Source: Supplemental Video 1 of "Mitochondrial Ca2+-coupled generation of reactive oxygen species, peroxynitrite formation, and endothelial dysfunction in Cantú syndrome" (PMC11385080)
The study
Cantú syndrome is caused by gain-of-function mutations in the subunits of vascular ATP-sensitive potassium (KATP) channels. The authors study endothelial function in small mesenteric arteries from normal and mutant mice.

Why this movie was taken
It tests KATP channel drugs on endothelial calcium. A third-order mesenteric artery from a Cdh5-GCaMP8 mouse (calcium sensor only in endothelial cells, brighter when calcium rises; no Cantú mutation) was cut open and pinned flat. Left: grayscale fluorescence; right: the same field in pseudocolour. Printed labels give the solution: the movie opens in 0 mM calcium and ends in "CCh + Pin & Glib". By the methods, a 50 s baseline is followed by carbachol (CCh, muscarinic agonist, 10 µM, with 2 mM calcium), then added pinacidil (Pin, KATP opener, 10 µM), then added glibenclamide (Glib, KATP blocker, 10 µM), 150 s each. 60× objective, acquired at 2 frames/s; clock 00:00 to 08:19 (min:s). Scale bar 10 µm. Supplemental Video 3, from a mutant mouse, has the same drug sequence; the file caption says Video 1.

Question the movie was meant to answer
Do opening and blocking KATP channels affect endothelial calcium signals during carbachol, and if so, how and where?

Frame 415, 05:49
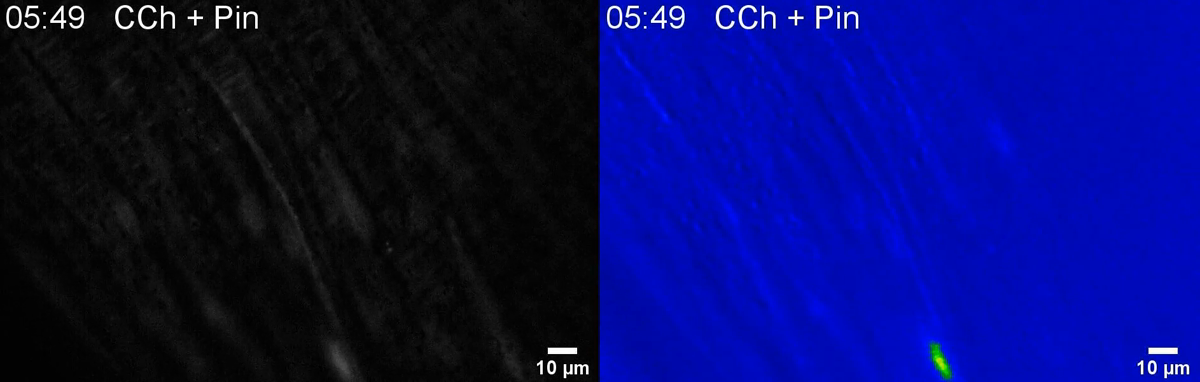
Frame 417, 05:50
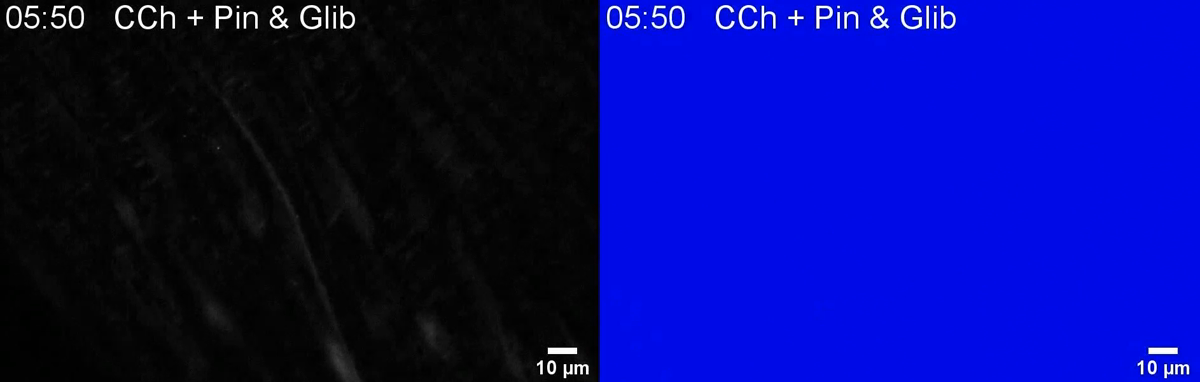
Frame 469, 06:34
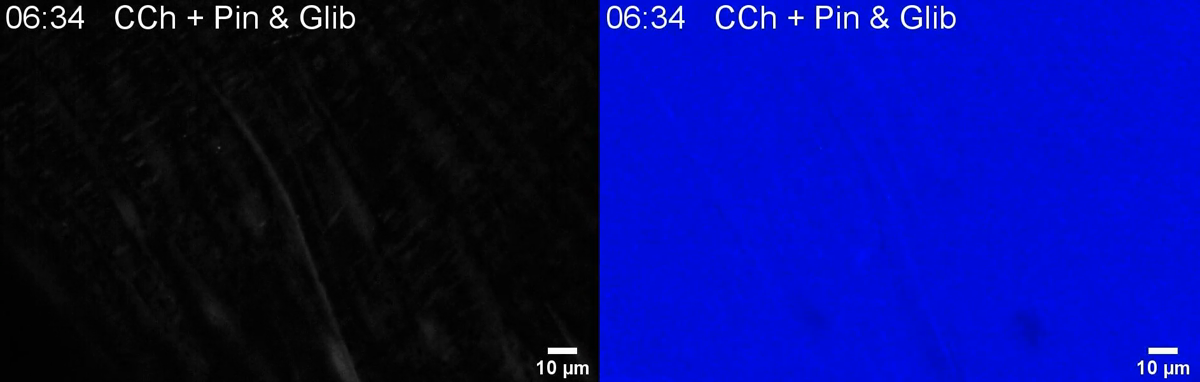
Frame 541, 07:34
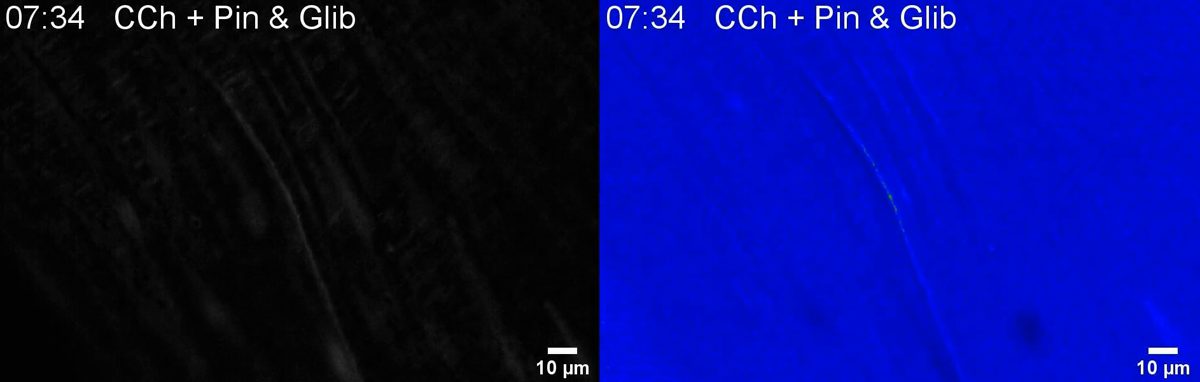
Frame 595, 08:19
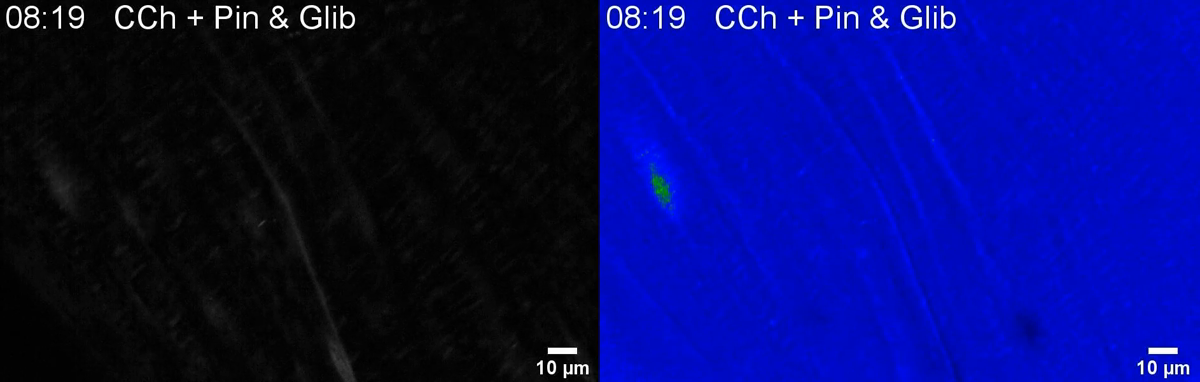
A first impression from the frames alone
Glibenclamide-period plateaus may be hidden because the cells were already bright in the new reference. Seen: the compact body is bright in GCaMP8 at 05:50, 05:57 and 06:11 while the change map is flat. It then spikes near 06:16 and falls below reference, where it stays. The field-edge cell that lights at 05:44 also remains bright in GCaMP8 well into glibenclamide. Inference: the compact body may have held raised calcium for 20 s or more, ending in a spike, despite presumed KATP block. Plateaus would then not require open KATP channels, and active area in the map would underestimate glibenclamide activity.

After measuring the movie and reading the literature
Reset baseline hides cells still bright under glibenclamide
One artery-lining cell in this movie stayed bright for the whole 150 seconds labelled as the channel blocker glibenclamide, but the colour map showed it as quiet because its zero level was taken while it was already bright.

What cannot be tested comes first. These movies contain no injury marker, no pinacidil-only time control and no sign of when glibenclamide reached the cells. They therefore cannot show that any plateau is independent of KATP channels. Video 3 speaks against a general resistant plateau: 0 of 15 fully reported sites stayed raised to the end.

What is seen is narrower and firm. At the glibenclamide label the change map becomes uniform, and raw brightness and focus shift too. The only cell found bright just before the label (1 of 1; a second site is strand) is the edge cell. It had risen more than fourfold in pinacidil while the field stayed at 1.00. Relative to its surroundings it was 9.8 before the splice, 9.7 after it and 7.6-9.7 to the end, and every glibenclamide frame was above twice its pre-rise level. The map counts it active for seven frames.

The compact body is weaker. It was dim in pinacidil and bright in the first glibenclamide frame, so refocusing could have revealed it, and only half the cell was bright. A 23 s plateau, spike, lower shelf and isolated fall favour calcium, but it is gone within about 45 s, so slow drug arrival remains possible.

Video 2 repeats the masking without a raw jump: the map goes flat over 3 of 3 bright cells. Two keep 0.92 and 0.61 of their rise late in glibenclamide; one drops to 0.35. Video 3's map is not reset and shows plateaus crossing the label.

Published traces lose the same signal. The Fig 4 trace that I match to the edge cell is a 6 s event ending vertically, although a late peak of that colour does not fit. In Supplemental Fig 8B, ROIs 1, 4 and 5 return near zero while raw is high; ROIs 1 and 4 then stay high throughout glibenclamide, ROI 5 does not. A running baseline would explain this, but the Methods describe only the first 10 images.

The paper's direction is not overturned. On a common reference glibenclamide area is 1.8% against 22% in pinacidil, both affected by focus, and most of the 1.8% is strands. The supported conclusion is that event counts miss steady brightness in a few cells. One fixed baseline applied to the original recordings, with a viability dye and a time control, would decide its meaning.

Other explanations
1. Focus change at the splice. For: raw median 0.66, striations appear. Edge cell: rose eight frames earlier with field at 1.00, ring ratio continuous 9.8 to 9.7, so 0.07. Compact body: onset is in the gap and only half the cell is bright, so 0.35; the isolated fall at 469-471 speaks against.
2. Slow drug arrival. Cannot be measured here. Fits the compact body (gone by about 45 s), the decays in Video 3 and one Video 2 cell; 0.5 for the compact body. Does not account for brightness lasting to the end in 3 cells.
3. Injured or calcium-overloaded cells. A sudden rise that never recovers fits; needs a viability dye. Not excluded, 0.35 for the edge cell.
4. Strand sliding onto the edge cell. Line profiles keep the cell peak separate from the strand by about 10 px; 0.05.
5. Display scaling. Would change cell and ring together; ratio is continuous; rejected for the edge cell. 
6. Plateaus run their own course whatever the drug. No pinacidil-only time control; one plateau ended in pinacidil. Open.

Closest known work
PMC7139994 (opened, passages) is nearest outside the source: endothelial calcium events in mouse carotid with acetylcholine; F0 by linear regression per ROI; events that do not decay by half are given durations to the end of recording. Same: non-decaying events are recognised. Differs: no KATP drugs, no reset reference.
PMC11385080 (source, opened): same cells and traces, treated as transient events reversed by glibenclamide.
PMC10174521 (opened, passages): static regions under- or overestimate signals by size. Same: analysis choice biases activity. Differs: spatial, not baseline.
PMC11727411 (search abstract only, not opened): SK channels likely amplify endothelial calcium influx, a possible non-KATP support.
Left as new: only that 4 cells in this paper's two movies are bright across the glibenclamide label and zeroed in the map. Loss of steady signals by a reset baseline is general knowledge.

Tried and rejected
Missing tests: viability marker, pinacidil-only time control, drug-arrival marker, original unscaled recordings; none can be run from these files. 
Rejected or weak: the global common-reference area (mostly strands and crosses a focus change); the same before-label search at the pinacidil label, which returned 16 sites, largely field-wide brightness recovery, and so shows the search can be misled by focus. 
Corrected: my first Video 2 list gave five spots, but four are pairs within two neighbouring cells, so it is 3 cells. Video 2's field also refocuses later in glibenclamide (a background control fell 12.6 to 7.9). Video 3 jumps between image states at 416-417, 440-441 and 476-477 (correlations 0.79-0.80), so its decay times are rough. The reader's suggestion that the compact body was already bright holds only from the first glibenclamide frame.

